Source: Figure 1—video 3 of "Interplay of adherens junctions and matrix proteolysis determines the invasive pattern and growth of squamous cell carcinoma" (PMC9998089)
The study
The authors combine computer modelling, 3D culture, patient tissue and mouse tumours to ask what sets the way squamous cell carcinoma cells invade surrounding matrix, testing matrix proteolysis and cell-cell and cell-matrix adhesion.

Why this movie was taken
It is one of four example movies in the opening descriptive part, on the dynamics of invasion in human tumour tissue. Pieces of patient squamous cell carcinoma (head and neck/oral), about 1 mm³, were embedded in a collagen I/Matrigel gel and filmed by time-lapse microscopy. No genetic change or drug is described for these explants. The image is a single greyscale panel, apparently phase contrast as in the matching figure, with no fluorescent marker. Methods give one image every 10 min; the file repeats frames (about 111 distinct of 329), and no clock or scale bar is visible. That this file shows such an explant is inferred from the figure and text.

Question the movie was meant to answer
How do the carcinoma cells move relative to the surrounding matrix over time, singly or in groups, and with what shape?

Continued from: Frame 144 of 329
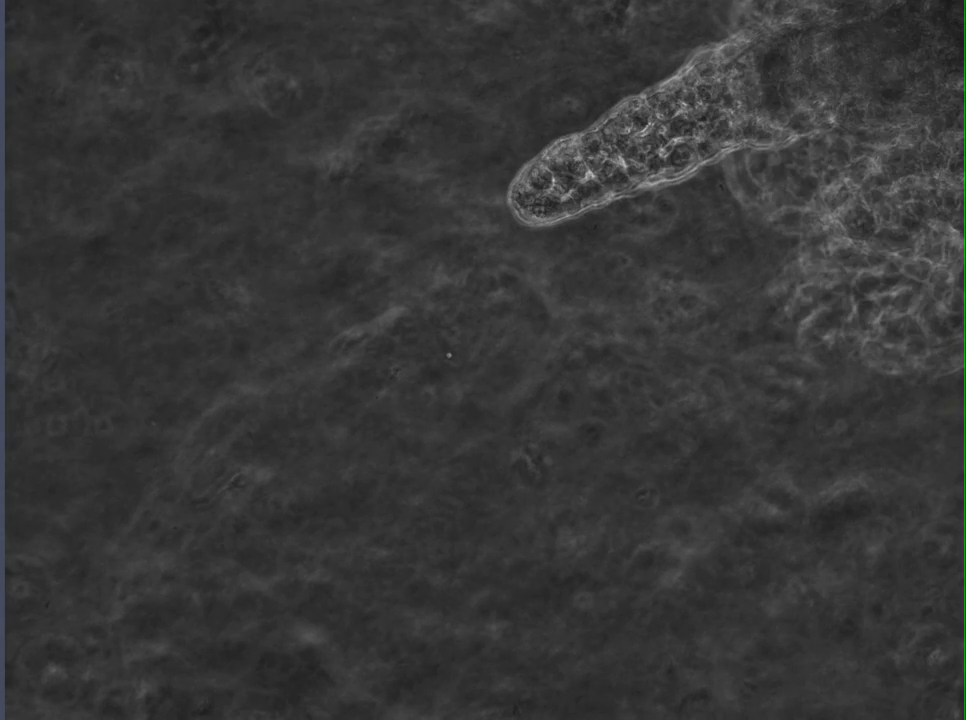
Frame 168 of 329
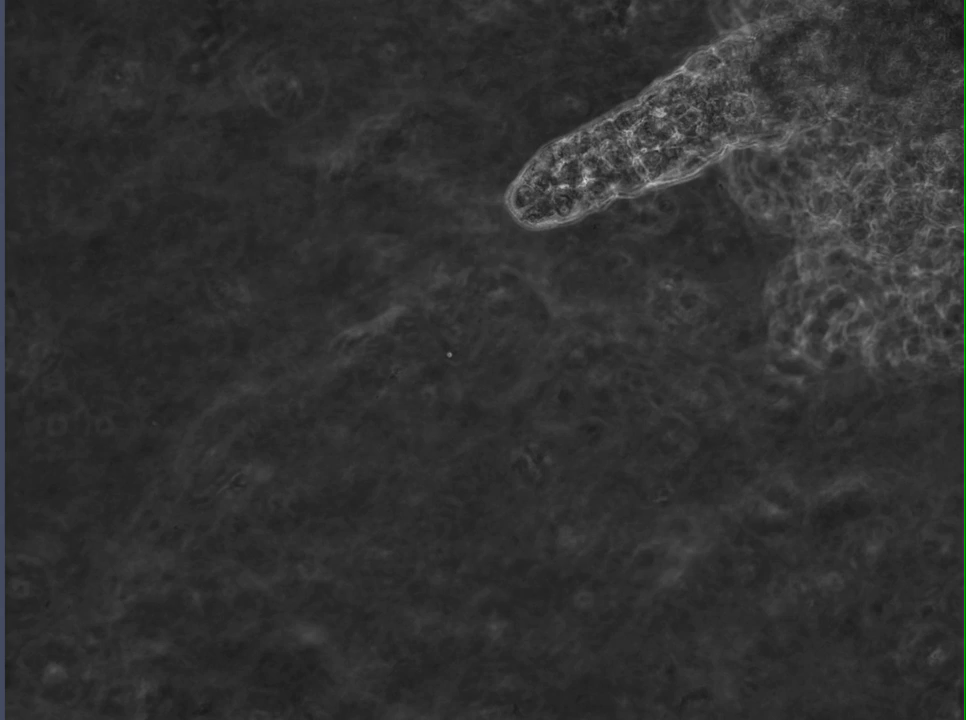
The carcinoma's lowest lobe spreads sideways as a connected group while the strand stays nearly stationary. Early in these 80 minutes, the lobe's flank beneath the strand reaches farther into the gel, then largely holds there. Its lower edge hardly moves and ends slightly drawn in, so the cells are probably redistributing rather than advancing on all sides, though a sharper rim may exaggerate the spread. The wavy outlines return to a rounded mesh, so they did not mark lasting stretching of the cells; reversible shape change or focus explains them better. The seam between lobes sharpens midway, then fades again without showing that they have fused.

The strand's tip gains only a sliver relative to the gel speck, while the cobbled cells behind it keep changing arrangement inside an unbroken margin. No carcinoma cell detaches. The presumed lone cell shifts a short way through the gel below the lobes and changes shape.

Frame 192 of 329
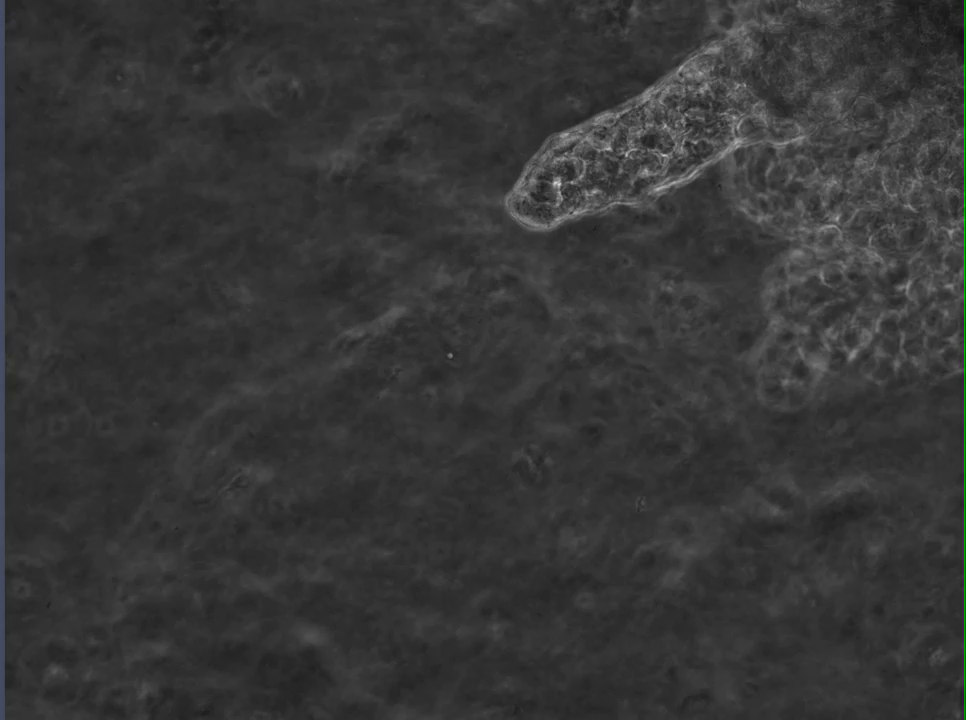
The carcinoma's lowest lobe now starts a new local outgrowth, while the strand remains nearly stationary. A few cells at the lobe's lower corner first bulge slightly, then over the second half of these 80 minutes push into the gel as a rounded bud, still continuous with the cells behind it. Nearby gel features stay put, so this is not whole-explant drift. A deeper layer coming into focus could exaggerate the bud, but its stepwise extension favours real outward movement. The cells there probably gain room where matrix yields or adhesion gives better grip, while crowding behind may help. The lower edge I described as drawn in can therefore advance locally.

The strand's tip gains no measurable ground relative to the gel speck, but narrows ahead of a more pronounced upper shoulder, another reshaping inside an unbroken margin. No carcinoma cell detaches. The presumed lone cell moves a short way farther from the strand's base and lobes, then largely stays there.

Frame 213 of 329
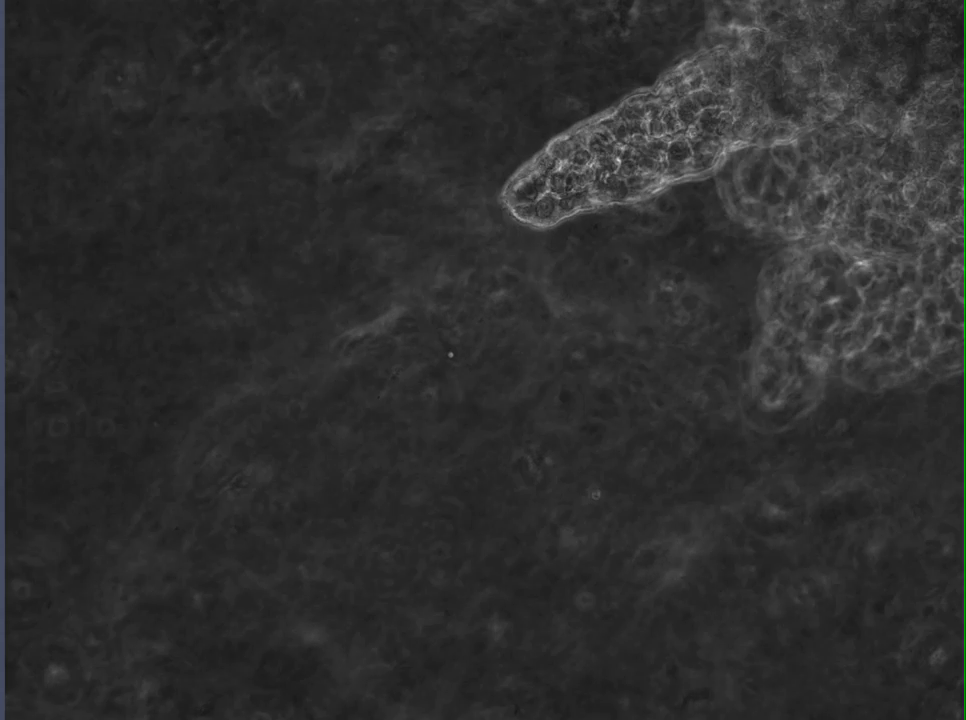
The carcinoma's new bud keeps growing and now looks like a short, blunt finger of several cells, still joined to the lowest lobe. Over about 70 minutes it changes little at first, then extends farther into the gel late in the interval while the gel speck stays put. Its persistence supports real outward movement, though a halo at its rim makes the exact gain uncertain. Local traction or yielding matrix, with crowding behind, probably drives it; phase contrast cannot separate these.

Just beneath the strand's base, the upper lobe resolves into a rounded knob with clear internal outlines and bulges only slightly outward, so focus may explain much of this change. The strand's upper shoulder smooths away, leaving a slimmer wedge, and its tip gains only a sliver. This again suggests that the outer layer draws in while cells repack.

No carcinoma cell detaches. The presumed lone cell can be followed from image to image as it moves about two cell widths farther from the lobes, alternately stretching and rounding up.

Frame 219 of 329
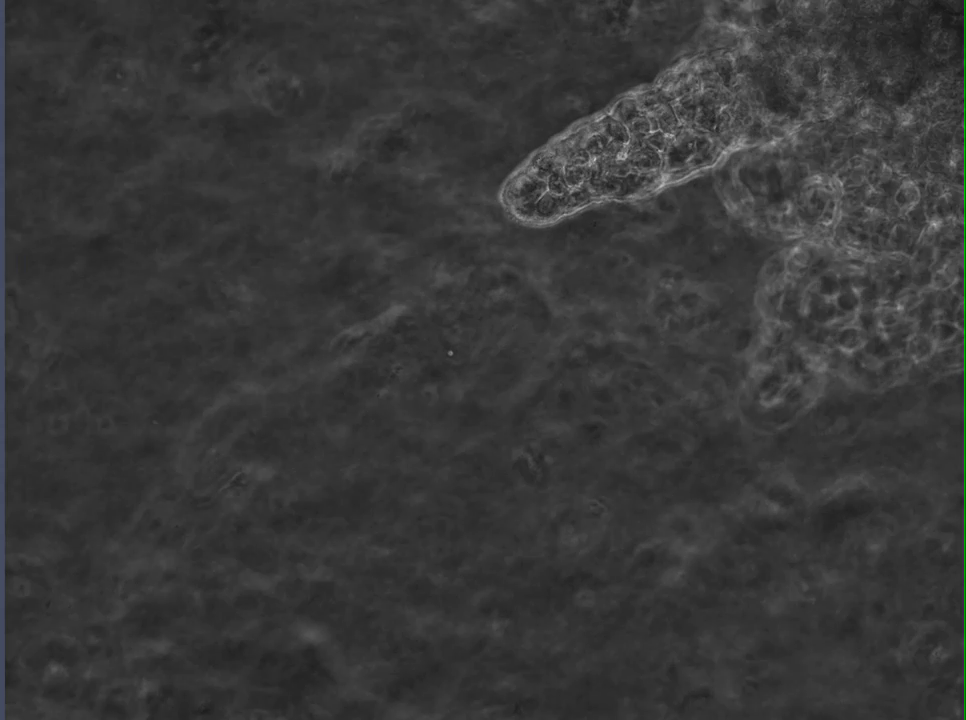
The carcinoma reorganises within its lobes while its outer front holds, over only about 20 minutes. In the upper lobe beneath the strand's base, a round, ring-edged profile emerges first faintly and then clearly behind the knob. It could be a cell rounding up, one cell wrapped by another, or a small whorl of flattened cells like those squamous tumours form as they keratinise. The lowest lobe's cells also look rounder and more sharply outlined, and the gel texture changes at the same time, so a shift of focal plane probably accounts for part of both changes.

The bud keeps its multicellular, blunt shape and edges slightly sideways, but its end goes no farther into the gel. That fits stepwise growth with a pause after its late extension. The strand's tip rounds off without clear advance, as its interior outlines change inside an unbroken margin.

No carcinoma cell detaches. The small rounded body in the gel fades, probably out of focus, so its identity remains open.

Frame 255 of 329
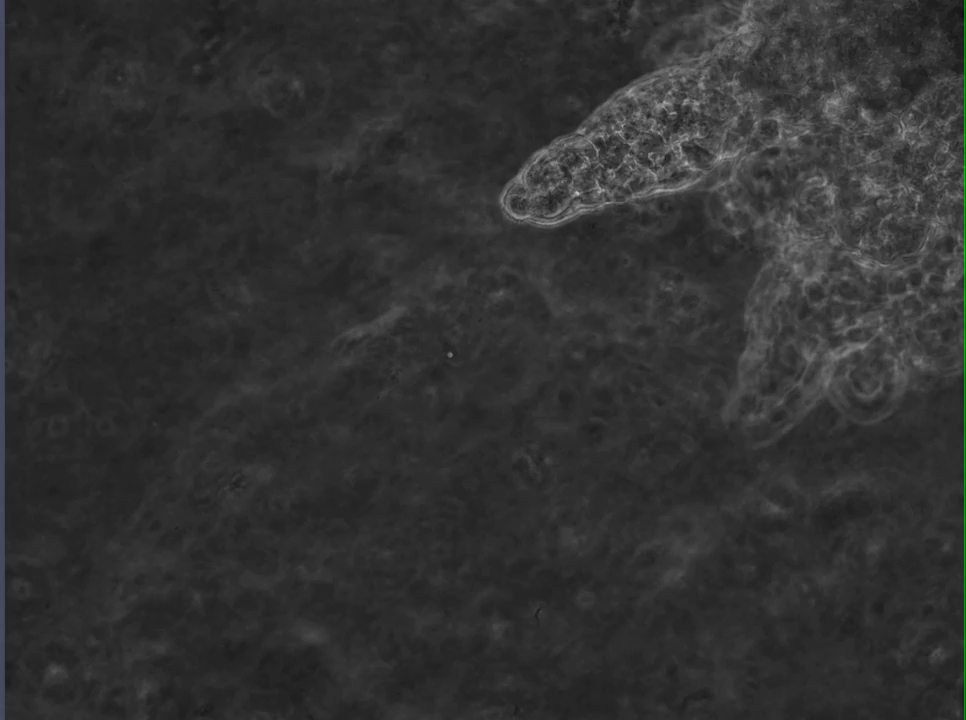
The carcinoma spreads sideways in several places while the strand's tip stays put. Over about two hours, the lowest lobe's first bud lengthens modestly and its flank straightens, making a tapered, multicellular wedge. Midway, a second rounded bulge appears beside it, then protrudes past the lower margin with a notch between them. Its concentric contours could be wrapped cells or an out-of-focus rim. On the other side, above the strand's base, another rounded bulge pushes into the gel, out of focus and so probably at a different depth.

The strand itself thickens toward its base by about half a cell width. Cells there move tipward while those near the tip make no net progress, so incoming cells probably pile up behind a stalled front; division could add to this. Crowding may then find weak points in the matrix, with local grip and proteolysis possibly helping.

In the upper lobe, a smooth curved boundary emerges and persists, perhaps the edge of a cohesive group. The earlier ring-edged profile soon loses its clear outline, which weakens the case for a keratinising whorl.

The tip briefly regains a knob, then tapers. No carcinoma cell detaches. The lone cell travels about six cell widths farther from the explant.

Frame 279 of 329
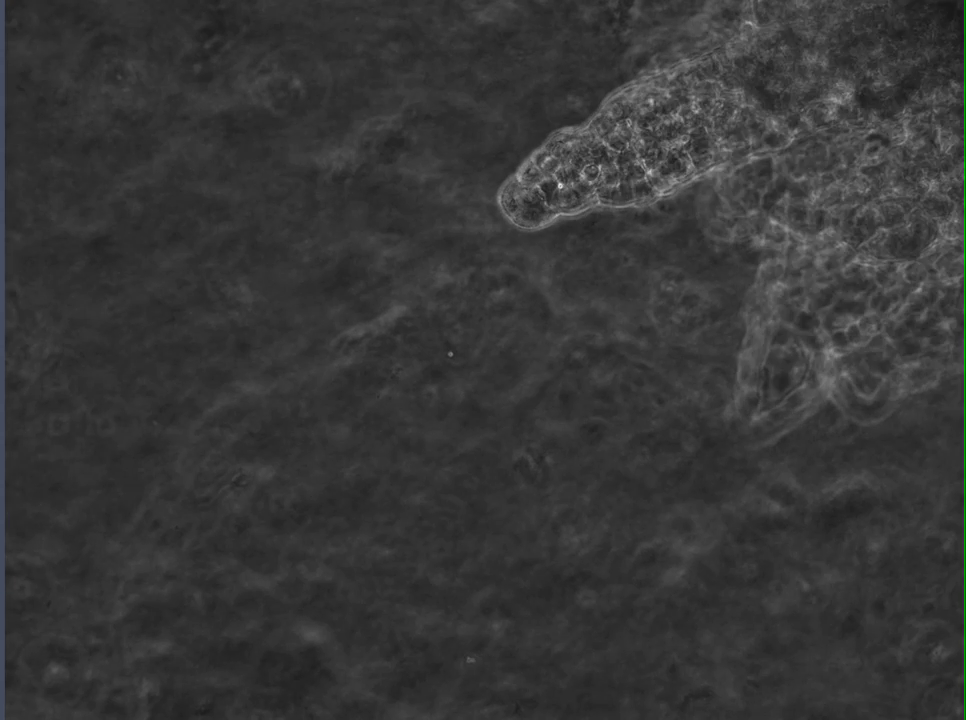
The carcinoma's two lower outgrowths stop extending and change shape over these 80 minutes, still joined to their lobe. The first wedge becomes sharper-edged and more angular, with its end level or slightly drawn in. The neighbouring bulge loses its rings and takes a V-shaped outline without reaching farther. Cells there may be pulling tighter against matrix that resists them, though focus probably explains part of the change. The lost rings weaken the idea of one cell wrapped around another.

The strand keeps thickening behind its tip: cells near the base still move tipward, those at the front do not, and the tip gains at most a hair's breadth relative to the gel speck. Its upper flank regains a notch and shoulder and its lower margin becomes scalloped, another turn of the shape cycle. Its lower edge now continues inward as a clear line past the upper lobe, so strand and lobe may be separate cohesive groups, or lie at different depths. The upper lobe's curved boundary persists, then fades.

No carcinoma cell detaches. The lone cell, now far out in the gel, lingers and then moves farther, about four cell widths in all.

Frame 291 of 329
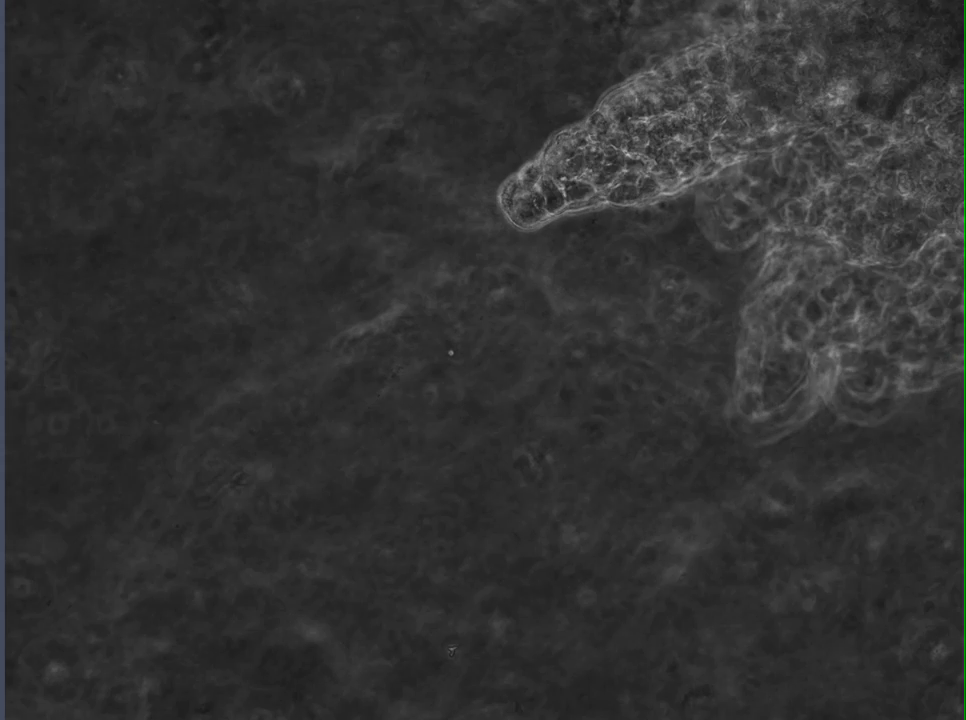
The carcinoma reorganises within its lobes over about 40 minutes while the strand thickens a little more behind a stationary tip. Beneath the strand's base, the upper lobe again resolves into a rounded knob with curved internal outlines, and the lowest lobe shows larger, rounder cell profiles. Cells are probably shifting or rounding inside cohesive groups, but so many outlines sharpen together that a focal change likely contributes.

The two lower outgrowths keep their reach while the wedge's end softens. Its neighbour's V-shaped outline gives way to rings, then a rounded, nested contour, so the V was no lasting contraction, and the coming and going of the rings may be largely optical. The line continuing the strand's lower edge inward breaks up, weakening my suggestion of a boundary between strand and lobe.

The strand's tip stays level with its earlier position relative to the gel speck, but it slims and its upper notch shallows, while dark, rounded profiles replace some granular texture. Cells behind still move tipward, which would keep feeding the thicker part. No carcinoma cell detaches. The small body far out in the gel changes shape and wanders a short way, consistent with a motile cell.

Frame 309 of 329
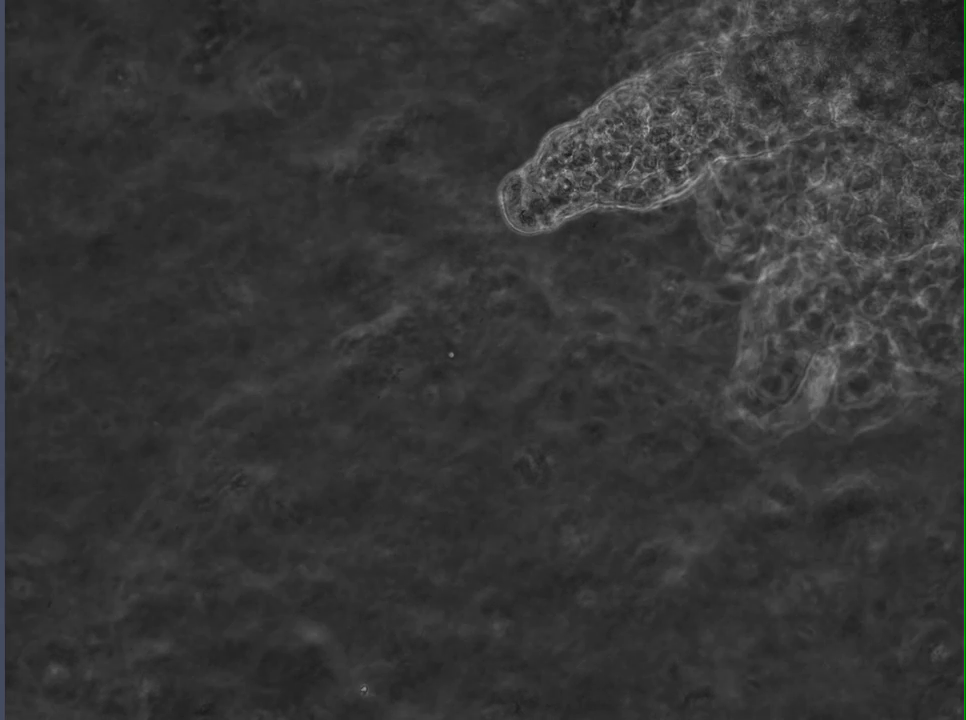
The carcinoma repacks within its cohesive groups over about an hour without advancing. The strand's tip stays level relative to the gel speck and regains its knob and waist, while the flanks behind it swell on both sides. Cells probably crowd there, since those along the strand still move tipward while the tip does not, another reversible shape change of the end inside an unbroken margin.

The strand's lower edge again continues inward as a sharp line past the upper lobe, partly restoring the idea of a boundary between them, though different depths could explain it. The upper lobe loses its rounded knob. A small bump at its edge soon blends back, so it was no escaping cell.

The lower outgrowths hold roughly their reach, with softer rims. The second loses its rings and shows several rounded profiles, suggesting a multicellular bulge rather than one wrapped cell.

No carcinoma cell detaches. The lone cell, faint at times but visible throughout, moves about five cell widths farther from the lobes and ends compact, contrasting with the stationary strand.

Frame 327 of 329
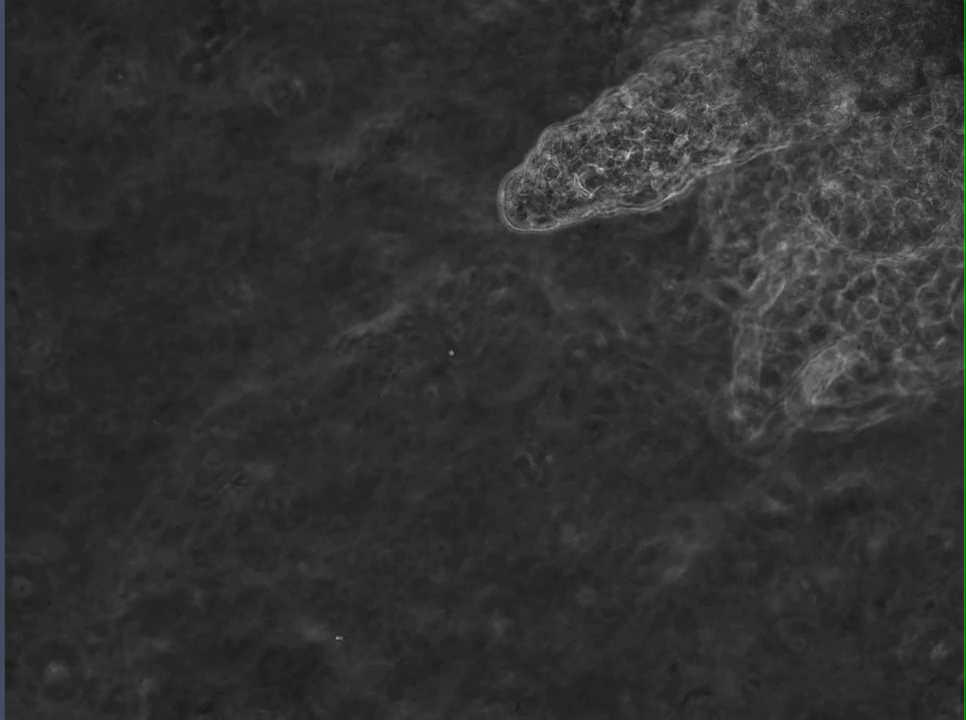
The carcinoma ends the movie as it began, remodelling in cohesive groups rather than shedding cells. Over this last hour the strand's tip gains no more than a sliver relative to the gel speck. A small bump rises on its upper flank and sinks back, the waist fills in and the end becomes an even, blunt wedge. The front has cycled between knob and wedge while gaining only about two to three cell widths in all, most of it in the first few hours, so crowding, outer-layer tension and matrix resistance have probably come close to balance since.

At the upper lobe's edge, an oval, ring-edged profile appears and is lost within about half an hour. It could be a rounded or swollen cell or a focus effect; nothing leaves. The strand's inward line and the upper lobe's curved lower boundary both persist, favouring distinct groups or layers. The lower outgrowths stay attached without clear gain, though the cleft between them becomes a broader, rounded patch, perhaps partly optical.

The lone cell turns, moves toward the explant, then steps back slightly, as a wandering motile cell might.

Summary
The carcinoma invades as connected tissue: cobbled cells repack inside a continuous margin while different parts of the front advance at different times. Times assume 10 min per distinct image, about 18 h in all. In the first 3.7 h (to frame 66) the strand's tip gained about one and a half cell widths relative to the gel, and cells all along the strand moved tipward with it. The tip then crept less than one further cell width over the remaining 14.5 h, ending two to three cell widths ahead of its start. The tip cycled between knob and wedge, and the strand thickened in the second half. The lower lobes spread farther: one flank widened from about 8 to 9.5 h, a bud formed by about 11 h, and a second bulge joined it by about 14 h, when another, out of focus, rose above the strand's base. Both lower outgrowths stayed attached to the end. Crowding, traction, outer-layer tension and yielding matrix probably set this balance; none was measured as a force, and focus changes affect the lobe outlines.

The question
The carcinoma cells move in groups, as a thick, blunt, tapering strand and as broad lobes that put out short multicellular buds. Frames 1 and 66 show the strand's advance inside an unbroken margin; frames 144, 219 and 327 show the lobes spreading and budding. No carcinoma cell visibly detaches. One small body wandered alone through the gel all movie long and ended more than twenty cell widths from where it was at 4 h; a second crossed quickly and left early. Nothing shows that either was carcinoma.

The movie answers group behaviour and shape clearly, and movement relative to matrix partly. The gel texture shifts toward the explant as the strand moves away from it, more near the explant than far, with slight stretch (under 1%) along that direction and compression across it. That fits tissue pulling on its matrix, as tumour spheroids in collagen do (PMC7192581), but stage drift may add to the overall shift. With one focal plane, no scale bar and no visible fibres, absolute speeds and forces cannot be given. The movie cannot identify the mechanism, and one explant cannot represent all tumours.

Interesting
1. The strand thickens while its tip stalls (frames 144 to 327), becoming nearly half again as wide toward its base. From about 12 to 15.5 h, cells toward the base kept moving tipward while those near the tip did not, so cells probably enter faster than the tip can open matrix; division may add. I am sure of the widening and fairly sure of the inflow, less of its cause, since depth is not seen. Nuclear labelling with 3D imaging, plus blocking division or proteolysis, would separate these.

2. The tip switches reversibly between knob and wedge (frames 66, 87, 108, 309 and 327). Pulses of outer-layer contraction against crowding could explain it. I am confident of the shape changes but unsure of the cause. A myosin reporter, laser cuts and ROCK inhibition would test it.

3. New buds arise on the lobes while the established strand pauses (frames 192, 219 and 255). Local weak matrix, better adhesion or unseen fibroblasts could select these sites; in another carcinoma, fibroblasts opened tracks that tumour cells followed (PMC4782997). Outgrowth is likely real, its cause a guess. Fibre imaging, fibroblast labelling and local matrix softening would test it.

